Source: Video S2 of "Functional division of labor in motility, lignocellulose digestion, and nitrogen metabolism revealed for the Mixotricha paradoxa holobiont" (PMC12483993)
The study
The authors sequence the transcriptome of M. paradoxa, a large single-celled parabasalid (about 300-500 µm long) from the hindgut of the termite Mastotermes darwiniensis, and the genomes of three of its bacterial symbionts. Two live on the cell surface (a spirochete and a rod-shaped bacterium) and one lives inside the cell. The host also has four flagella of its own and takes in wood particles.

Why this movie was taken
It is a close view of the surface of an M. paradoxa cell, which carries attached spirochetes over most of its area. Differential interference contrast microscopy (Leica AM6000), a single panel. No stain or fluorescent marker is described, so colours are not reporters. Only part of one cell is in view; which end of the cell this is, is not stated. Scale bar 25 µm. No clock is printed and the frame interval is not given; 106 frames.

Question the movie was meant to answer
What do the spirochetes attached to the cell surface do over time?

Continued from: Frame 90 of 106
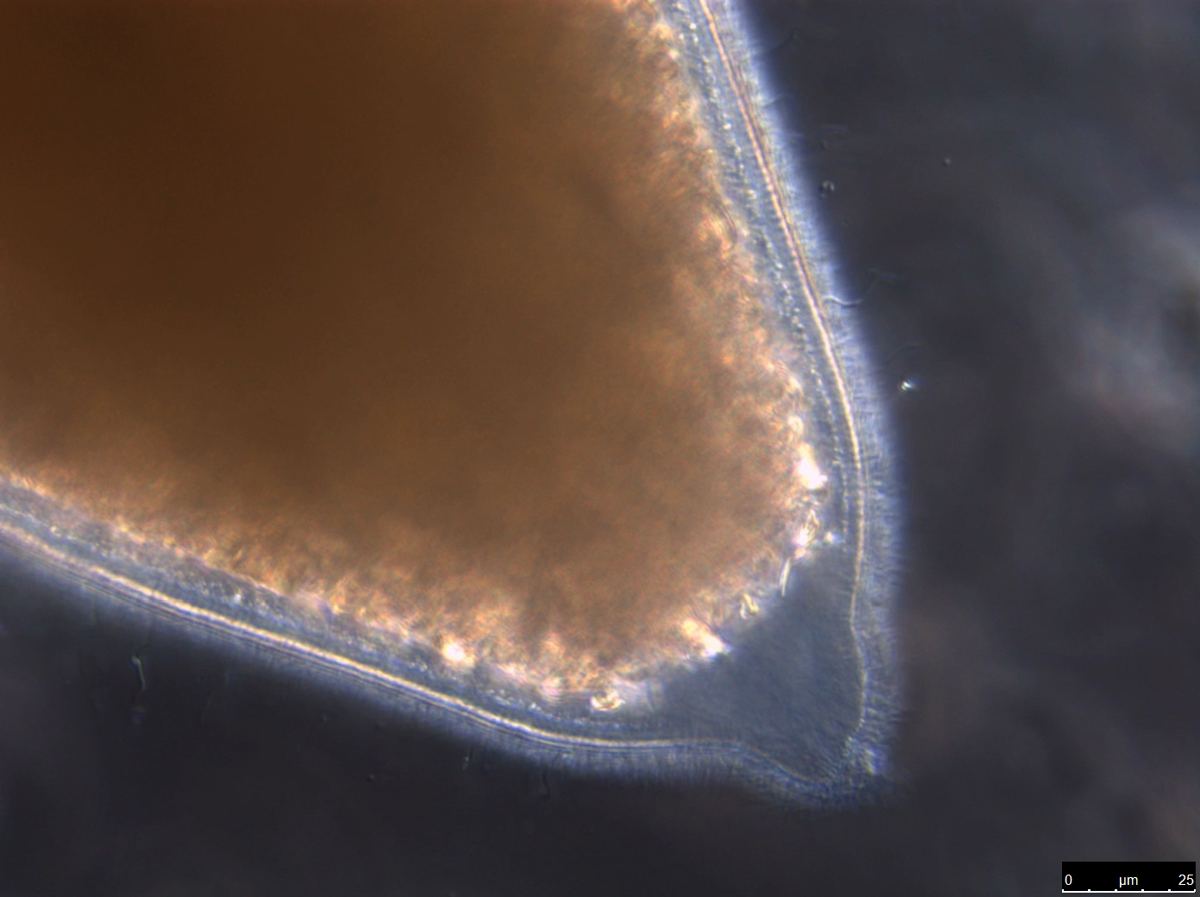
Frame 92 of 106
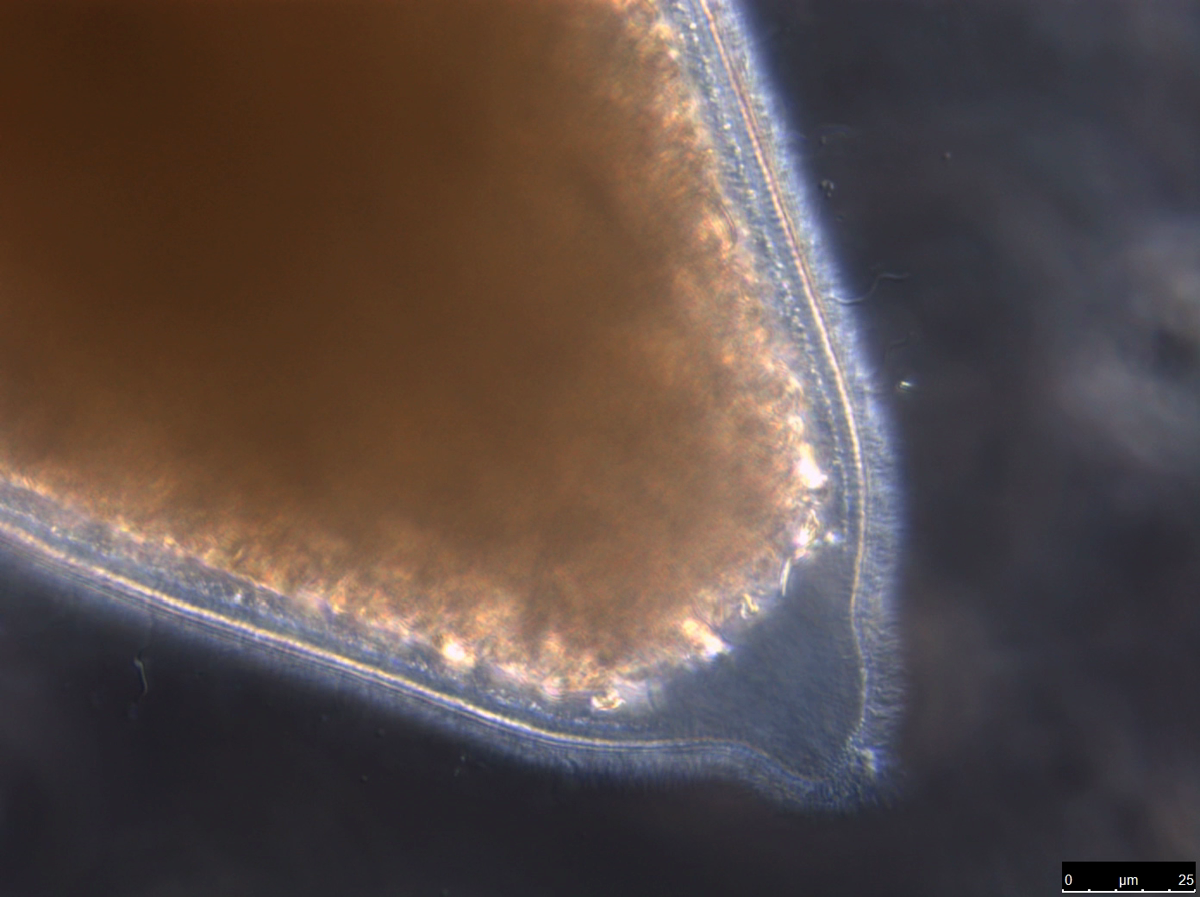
The long spirochete nearer the tip brings its free end back into the focal plane about a fixed base. Its first bend stays in the same stretch of coat, while its blurred outer part sharpens into a continuous S ending in a segment that points away from the host. Most of this happens in the first step. The cell had the same stepped shape earlier, so a wavy body tilting or turning about its anchor probably explains the fading and return better than a new bend each time. Periplasmic flagella could drive that, but fluid motion could also tilt the cell. The long cell farthest from the tip now leaves the focal plane altogether.

Just tipward, the thin filament changes from an outward arch to a fainter, kinked line beside the same coat, consistent with another tethered spirochete. The adjacent compact spot hardly moves, arguing against strong local flow, although waves of bending still pass away from the tip through the short cells above an unmoving cortex.

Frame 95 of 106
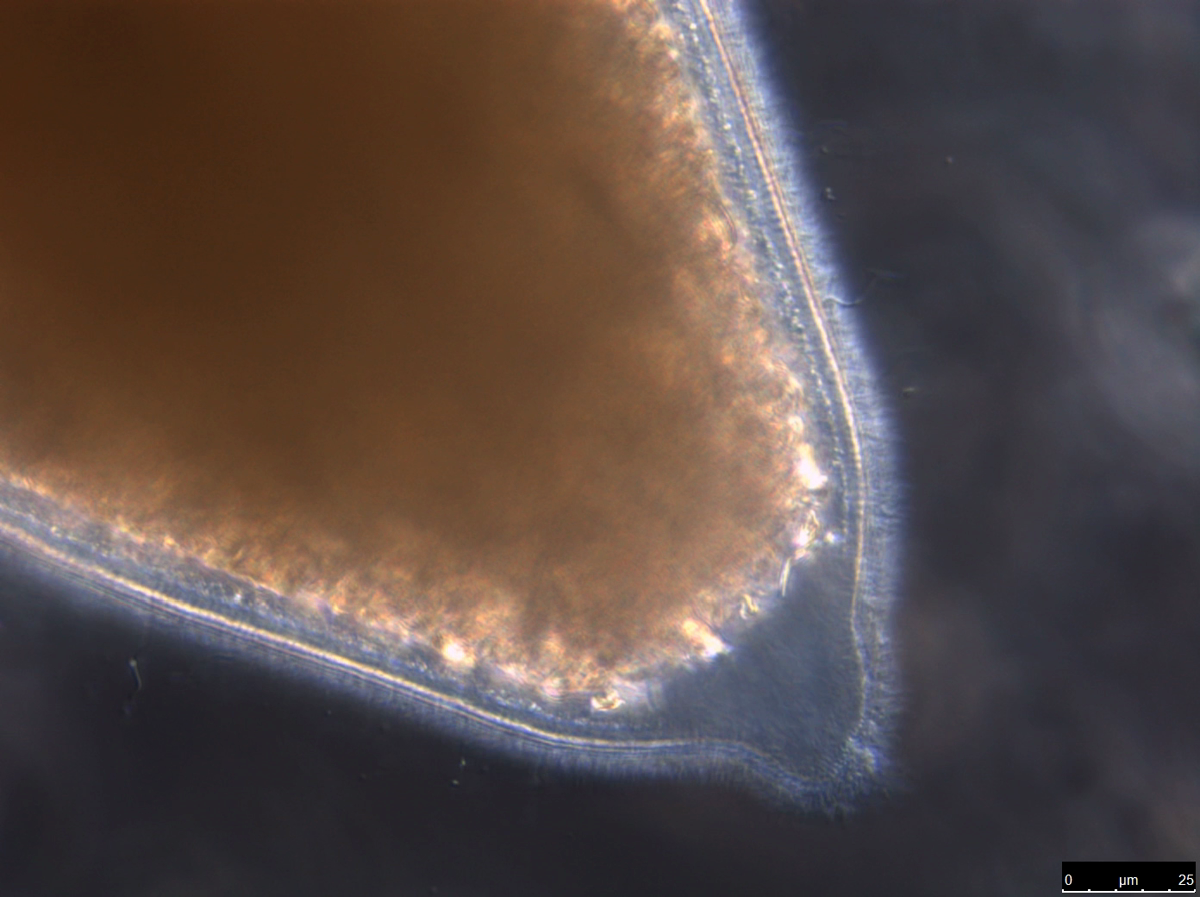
The long spirochete nearer the tip keeps its anchor while its free end probably swings out of the focal plane again. Its basal bend stays crisp in the same stretch of coat, but the outer part of the S, still clear one frame later, then fades over two steps without the cell moving along the flank. That is compatible with turning about the anchor, but does not prove it. The long cell farthest from the tip stays out of view, as it has between earlier appearances. The thin filament just tipward fades almost completely and the nearby spot dims too, so a small focus change could contribute.

Loose material barely travels: the spot keeps its place, and on the opposite flank the steady long cell, still joined to the fringe, shifts only about 1 µm away from the tip. The fluid near the host therefore shows no strong, sustained current, even though the short coat cells go on passing waves away from the tip over an unmoving cortex. The host makes no headway.

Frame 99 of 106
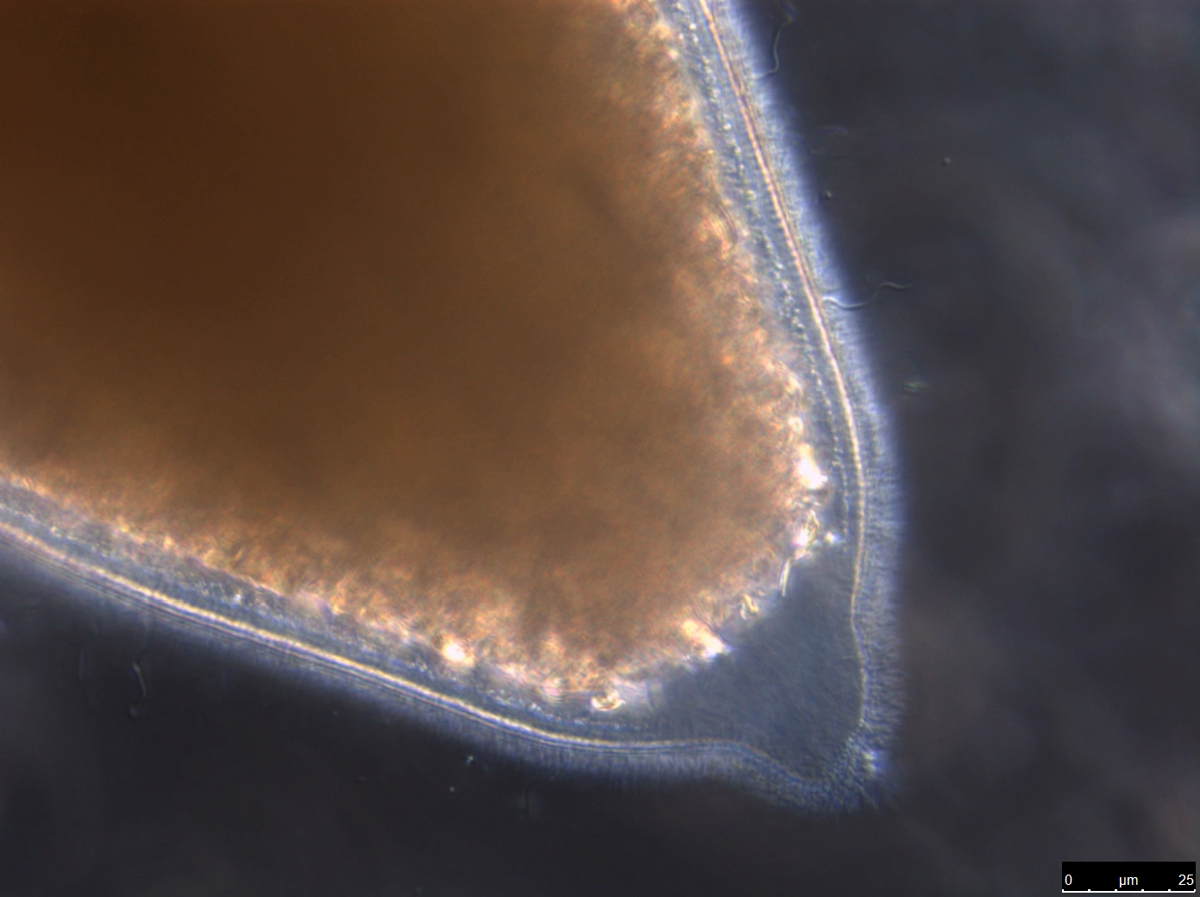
The long cell farthest from the tip returns for the third time by the same route. After its absence it shows first as a trace along the coat, then as a curved body about 14 µm long running close to the surface and hooked away from the tip, over the same stretch of flank. A body repeatedly leaving and re-entering focus in the same starting pose strongly suggests one cell turning about one anchor, though its base is not clear in these frames.

The long spirochete nearer the tip also brings its free end back while its base holds: over two frames the faint outer part links up into a continuous S pointing away from the host. Returning to much the same shape suits a fairly stiff, wavy body tilting on its anchor. A slight focus shift may help reveal both cells, yet the thin filament just tipward does not return with them.

Loose particles shift by only 1–2 µm, so local flow remains weak. The short cells continue to pass waves away from the tip above an unmoving cortex.

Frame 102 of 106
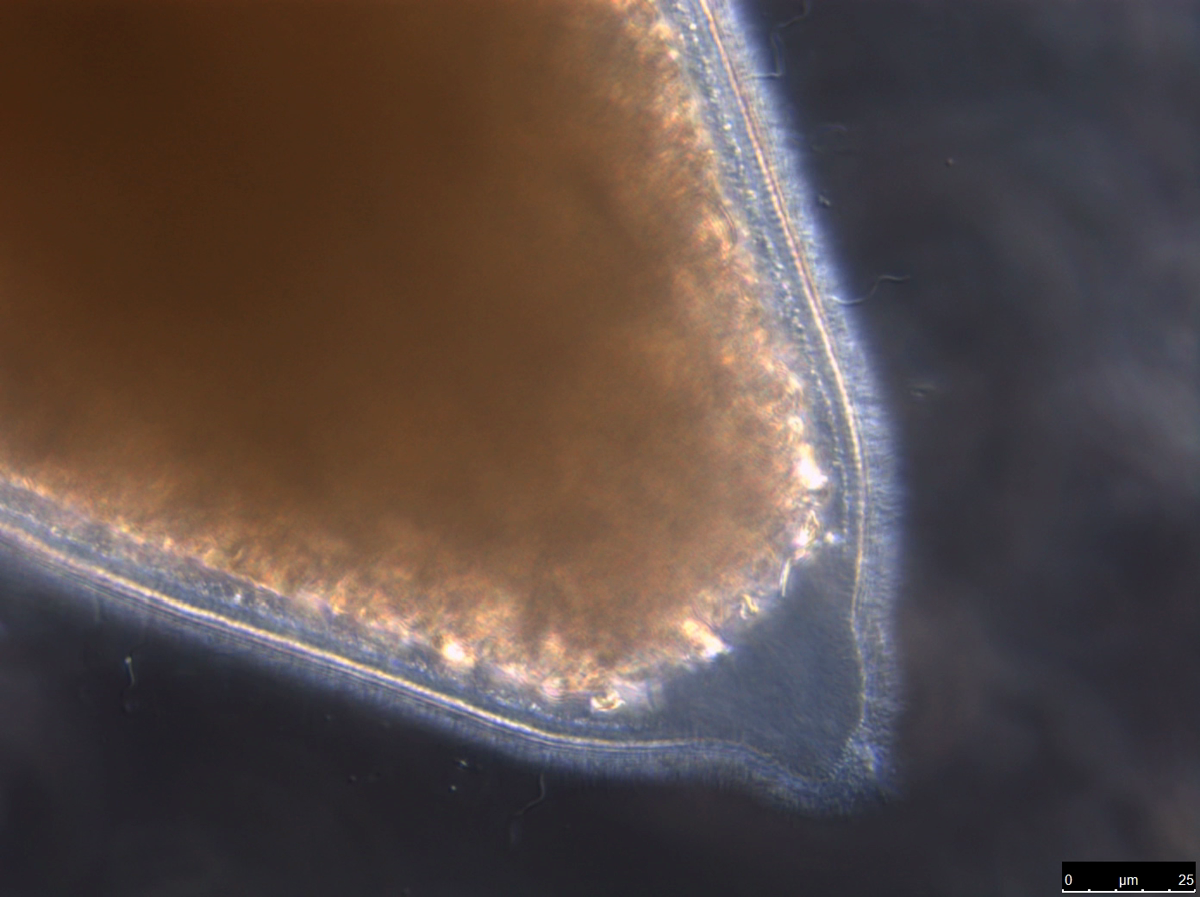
The long spirochete farthest from the tip opens outward from its anchor. Over these three steps its smooth curve becomes a stepped body, and a short segment again runs straight out of the coat before the body turns away from the tip. This is the same sequence it followed after earlier absences, which makes a repeated turn about one base the best reading. The cell nearer the tip stays at the same stretch of coat, and its outer S remains sharp and nearly unchanged.

On the opposite flank near the tip, the quick wavy cell, about 13 µm long in view, comes back after a pause with its near end at its usual place on the fringe and sweeps once more. The steady long cell farther back keeps its thin link to the coat; the bright point at its outer end is probably a loose particle that has drifted against it.

Waves of bending still pass away from the tip through the short cells over an unmoving cortex, and loose particles shift only 1–2 µm.

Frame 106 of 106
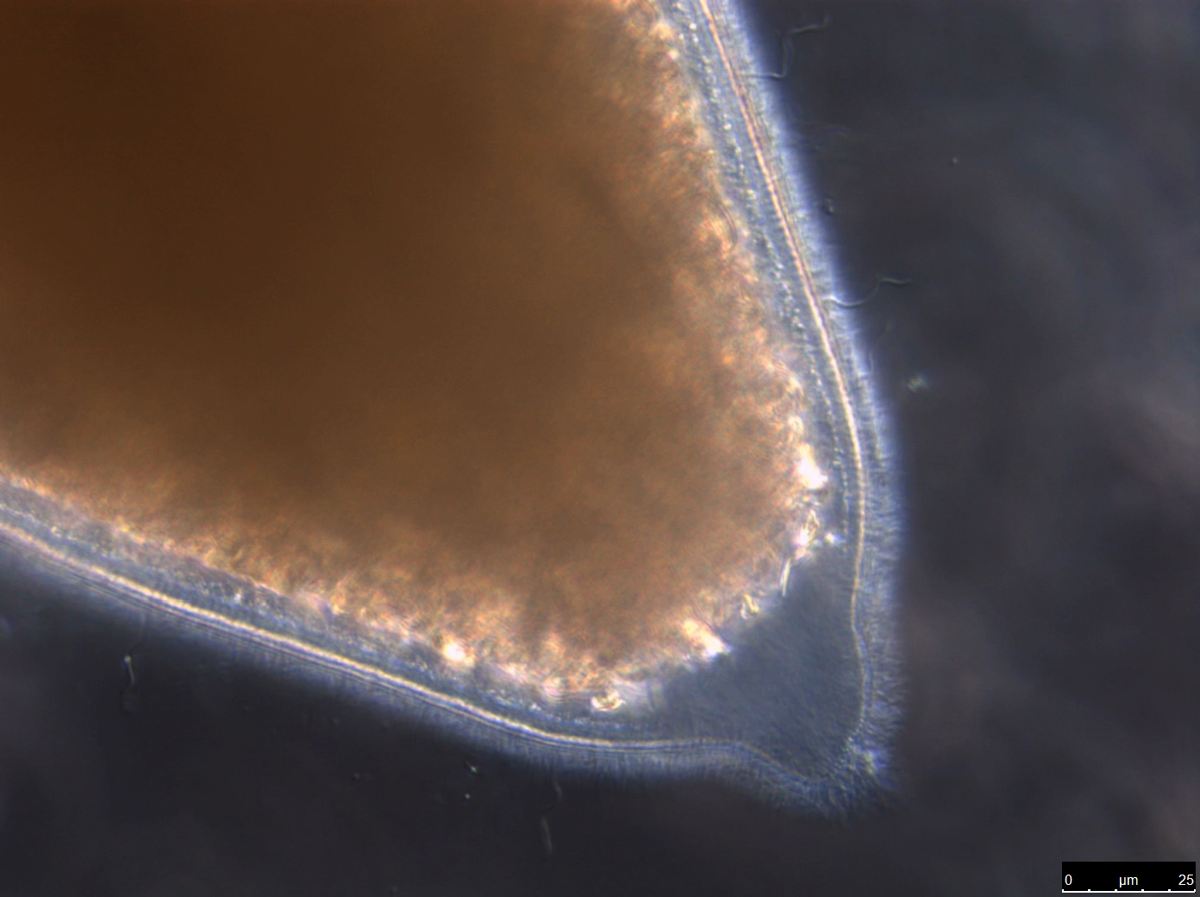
The long spirochetes are still turning or bending on fixed anchors. In the one farthest from the tip, a short segment leaves the coat at the same place while the free part sharpens into a fuller stepped shape, ending in a segment that points away from the host. The cell nearer the tip keeps its base and S-shaped outline, changing little. On the opposite flank, the quick cell near the tip fades and then returns as a full wavy body from the same point on the fringe, so it is attached and sweeping, not drifting.

To the end, the short cells pass waves of bending away from the tip above an unmoving cortex. The movie therefore shows tethered spirochetes that move their free ends at individual rates when long, and in coordinated, patchy waves when short, probably by their own periplasmic flagella. With the frame interval unknown, the true beat rate cannot be given, and beating faster than the sampling could even disguise the direction. The host never advances, so the link to propulsion stays untested here.

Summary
*Mixotricha* carries its spirochetes on a firm cortex. Each cell is held at one end and free to bend or turn, probably by its own periplasmic flagella. Earlier work credits the coat's coordinated undulation with propulsion.

Frame numbers are the only timing here. Throughout frames 1–106, the host cortex and wood-filled interior stay in place while waves of bending pass through the short spirochetes, away from the tip on both flanks. The pattern repeats about every 6–7 frames, with crests typically 4–6 µm apart, so it travels roughly 0.6–0.9 µm per frame, and faster beside the tip in frames 53–66. Order is patchy, strongest between cells a few micrometres apart. The long cells move at their own rates. The one nearer the tip mostly tilts, its outer part faint in frames 64–67, 79–83, 88–90 and 94–95. The one farther back repeatedly leaves focus and returns lying along the coat (frames 17, 34, 63, 97), then opens into a stepped body from the same base. On the opposite flank, a cell near the tip sweeps about every 4–5 frames in bursts, and another farther back stays linked to the fringe. Loose particles show only weak, changeable drift.

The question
Attached spirochetes stay on the host and move their free ends, rather than swimming away or migrating along the surface. The short ones do so in coordinated waves running away from the tip, clearest on the flank with the long cells and weaker on the other; the same bias is absent inside the host. Tethering is clearest where basal segments enter the coat (frames 1–5, 20–28, 38–44, 67–74, 102–106 for the farther long cell). Without the frame interval, beat rate and speed in real time stay unknown, and beating faster than the sampling could alter the apparent direction. The host never advances and nearby particles do not stream away from the tip, so this movie cannot show whether the waves propel it. In the companion movie a swimming cell leads with its narrow end, so these waves probably run from front to rear.

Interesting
First, the waves run in mirror image on the two flanks. Fluid coupling between neighbours could set them up, since in other systems it can lock oscillators together unaided (PMC4528573), or the spacing and tilt of host attachment sites could impose the direction. I am confident of the waves, not of their cause. High-speed imaging in fluids of different viscosity, and after disrupting the cortex, would separate these.

Second, the long cells, about 20 µm, do not keep one rhythm: neighbours turn at different rates or pause, as the opposite near-tip cell does in frames 89–98. They could be a second spirochete species or longer cells of the same one, reaching beyond the layer where coupling is strong. My confidence in the different rhythms is high, in their identity low. Species-specific FISH after live imaging would test this.

Third, the far long cell usually returns in the same pose and order, which suggests turning about its anchor, but in frames 46–50 it seems to rock back. Either its motor reverses or fluid motion pushes it. Multi-plane imaging with and without an inhibitor of flagellar motors would separate rotation, bending and passive tilt.

